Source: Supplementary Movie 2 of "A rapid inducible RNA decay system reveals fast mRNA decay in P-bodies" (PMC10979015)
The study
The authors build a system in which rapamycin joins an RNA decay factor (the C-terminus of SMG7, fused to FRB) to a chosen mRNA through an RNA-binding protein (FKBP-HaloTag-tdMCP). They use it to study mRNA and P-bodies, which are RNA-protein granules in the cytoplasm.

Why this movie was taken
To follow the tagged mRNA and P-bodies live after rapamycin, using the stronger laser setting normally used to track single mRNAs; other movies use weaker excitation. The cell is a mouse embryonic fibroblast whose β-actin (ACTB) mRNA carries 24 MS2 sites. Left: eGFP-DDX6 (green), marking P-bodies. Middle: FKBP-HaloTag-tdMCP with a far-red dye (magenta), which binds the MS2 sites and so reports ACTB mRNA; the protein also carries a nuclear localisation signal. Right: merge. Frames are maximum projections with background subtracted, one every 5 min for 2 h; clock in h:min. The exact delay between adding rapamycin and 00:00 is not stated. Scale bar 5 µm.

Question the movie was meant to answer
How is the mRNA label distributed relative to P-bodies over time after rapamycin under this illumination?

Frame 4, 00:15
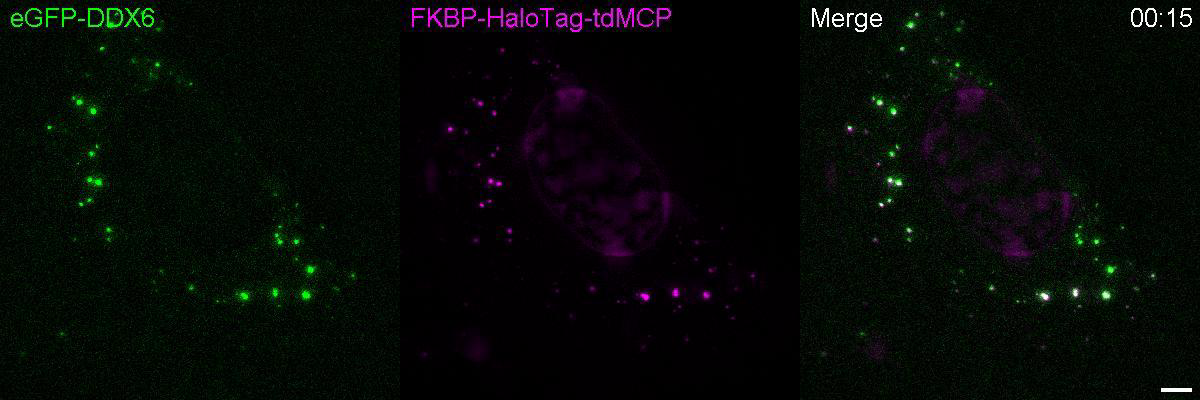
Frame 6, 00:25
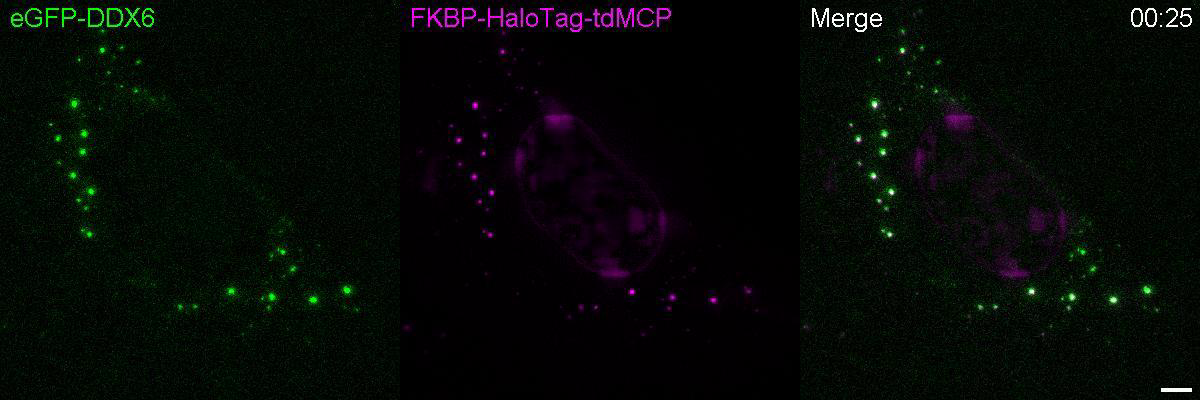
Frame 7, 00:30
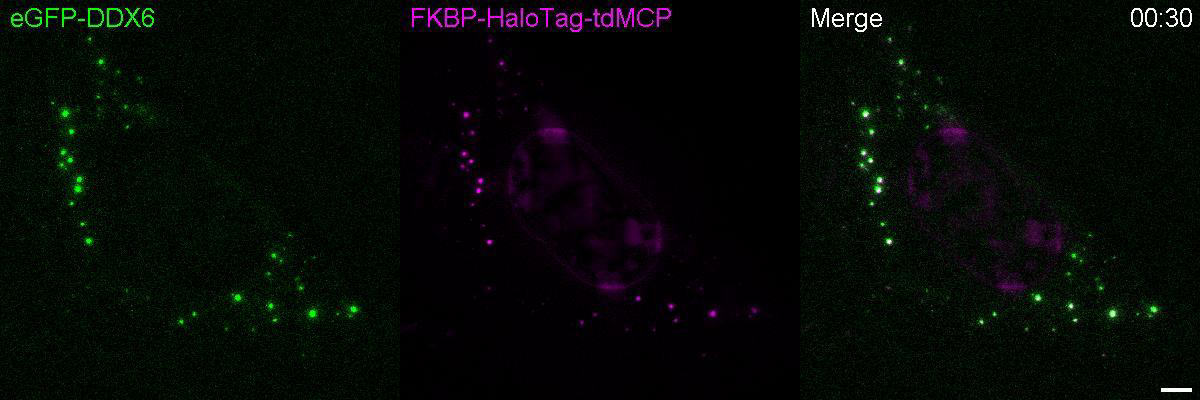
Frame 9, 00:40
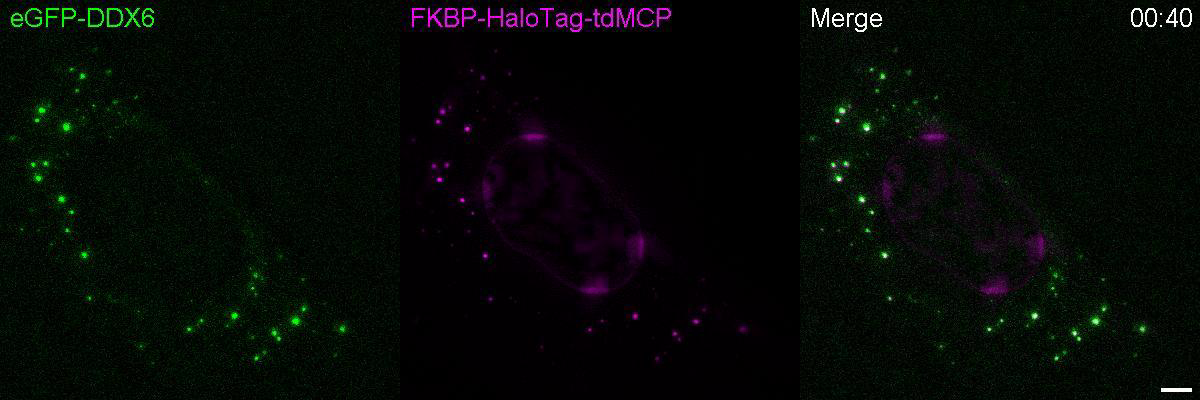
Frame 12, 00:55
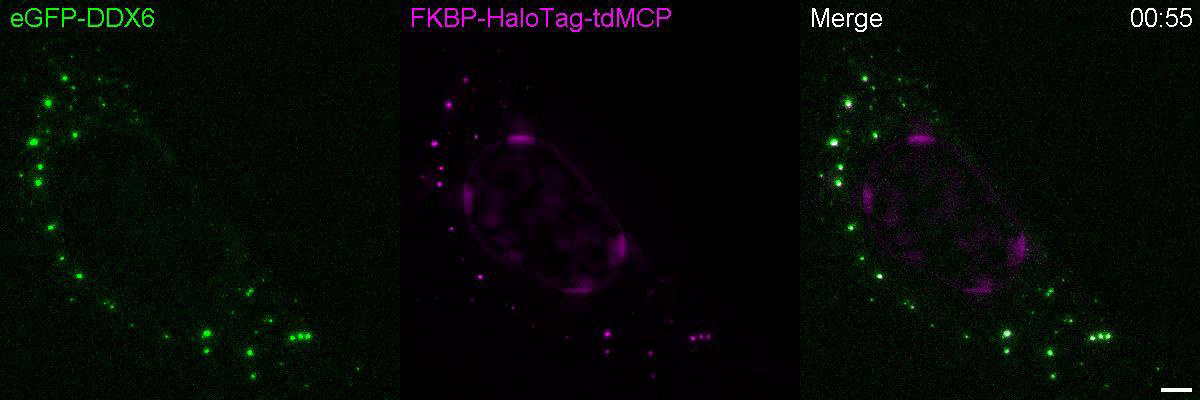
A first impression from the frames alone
Under strong light, P-bodies keep tethered-mRNA label for two hours instead of clearing it. Seen: tdMCP loads P-bodies by 00:15 and bright labelled bodies remain at 02:00, at about three fifths of peak in the earlier measurements. In the companion cell under weaker light, the notes record near-complete loss by one hour. Bleaching would act in the opposite direction. Inference: illumination stress lets SMG7-tethered mRNA enter P-bodies but slows a later step (deadenylation, decapping, 5'-3' decay or exit). The imaging dose would then decide whether P-bodies look like transient or long-term stores. The comparison is one cell per condition, and decay itself is not measured.

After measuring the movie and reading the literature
Strong imaging light keeps tagged mRNA in P-bodies
In the one strongly lit cell filmed, the glow of mRNA marked for destruction stayed in P-bodies for two hours instead of fading within about one, a result the source paper itself reports, plots and tests in more cells.

First, what could not be tested: cause. The movies hold one strongly lit cell, two weakly lit ones and two arsenite cells, so light causality rests on the paper's own data, and no movie shows which decay step changes.

When rapamycin ties the SMG7 fragment to ACTB mRNA, the label gathers in P-bodies within 15-20 minutes. Measured at each DDX6 spot against local background, 0.54 of the peak remains at two hours in the strongly lit cell (1 of 1), against 0.11 in the measured weakly lit cell; a second weakly lit cell clears by eye. Bleaching and saturation cannot create this. With arsenite and weak light 0.60 remains (1 of 1), so weak light can reveal retained label. Arsenite without rapamycin loads nothing clear. Even in the strongly lit cell, about half the P-bodies lack label at two hours.

This is the authors' own headline for the movie: label persisted up to two hours at single-mRNA laser power and dissolved within an hour at minimal power, with laser-made oxidative stress proposed. Fig. 5 plots this cell and averages 14 strong-light and 8 weak-light cells. That average is about 0.32 at two hours, so the movie is a strong example. Fixed cells lit by a blue LED keep more ACTB-MBS RNA, in P-bodies and in total (Supp. Fig. 9d,e). Coding-sequence probes also fill P-bodies, though shown only at 30 minutes without light stress.

The mechanism is only partly supported. Most RNA surviving LED light appears to lie outside P-bodies, so clearance may fail cell-wide and P-bodies may be refilled. Damage at the dye is another possibility: only the 640 nm laser was raised, exciting the dye on the mRNA-bound protein, and the LED cells also carried a Halo dye; such dyes can damage attached proteins. Arsenite's similar effect argues for general stress. A dye-free light control would help decide.

I also followed one lead not found in the paper: DDX6-bright bodies seemed to keep most label. Further tests weakened it. Single-body tracks showed no brightness effect in the arsenite cell (0.75 bright, 0.77 dim, 12 tracks); the strongly lit cell gave only 9 pooled tracks (0.67, 0.19); and extra background subtraction exaggerates the pattern. Fusion also occurs. I do not claim it.

Overall: confirmed, and already reported, plotted and tested in the source paper; low residual interest.

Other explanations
1. Detection limit: dim label lost only in low light. About 5%: decline starts well above noise, and arsenite under the same weak light stays labelled. 
2. Cell-to-cell variation. About 10% as the whole explanation: 1 high-light movie cell, but 14 v 8 cells in Fig. 5d; few experiments. 
3. Retained coat protein or MS2 fragments. About 15% as a late contributor under light. Against: coding-sequence probes also fill P-bodies at 30 min (Supp. Fig. 4a,b); SMG7C alone is not in P-bodies (Supp. Fig. 5a). For: that test is at 30 min without a light-stress condition, and Supp. Fig. 9d,e draws the MBSv1 probe. 
4. Local dye damage instead of cell-wide stress. About 25%, as mechanism: only the 640 nm laser was raised (2% to 10%, 488 unchanged), exciting JF646 on the mRNA-bound protein, and LED cells carried JF503, which I expect blue light to excite (inference). Dyes on self-labelling tags can damage their attached protein (PMC11503488). Against: arsenite gives the same retention under weak light. 
5. Continued loading from surviving cytoplasmic mRNA. About 35% as contributor; total RNA also survives (Supp. Fig. 9e). Not separable here. 
6. Fusion and subtraction floor: account for some of the uneven distribution, not for the retained sum.

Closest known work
PMC10979015 (source; opened): nearest known and the same observation, comparison and hypothesis, with population data; nothing about the main finding is left as new. PMC5752201 (opened): yeast P-bodies store some mRNAs and degrade others depending on stress; nutrient stress, no light, no tethering. PMC11503488 (opened): HaloTag dye light damage through singlet oxygen; supports the dye rival, no P-bodies. PMC10620154, PMC11567556 (openings only): light dose alters mitosis and organoid cells. PMC9882958 (opening only): P-bodies in 5'-3' decay in fly embryos, not light. Left as possibly new: only the weak brightness-dependence lead.

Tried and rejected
Fixed-threshold spot detection picked up noise in low-light movies (over 600 peaks); replaced by noise-scaled detection with shifted controls. Nuclear label as bleaching control rejected. Automatic count on Movie 1 noise-dominated. Single-body tracking: 0 complete 40-min tracks at a strict link distance in the main movie, 9 at a looser one; arsenite 12 tracks, no brightness effect; low light too few. Extra-floor test showed a bias towards the brightness pattern. Searches found nothing closer than the source.

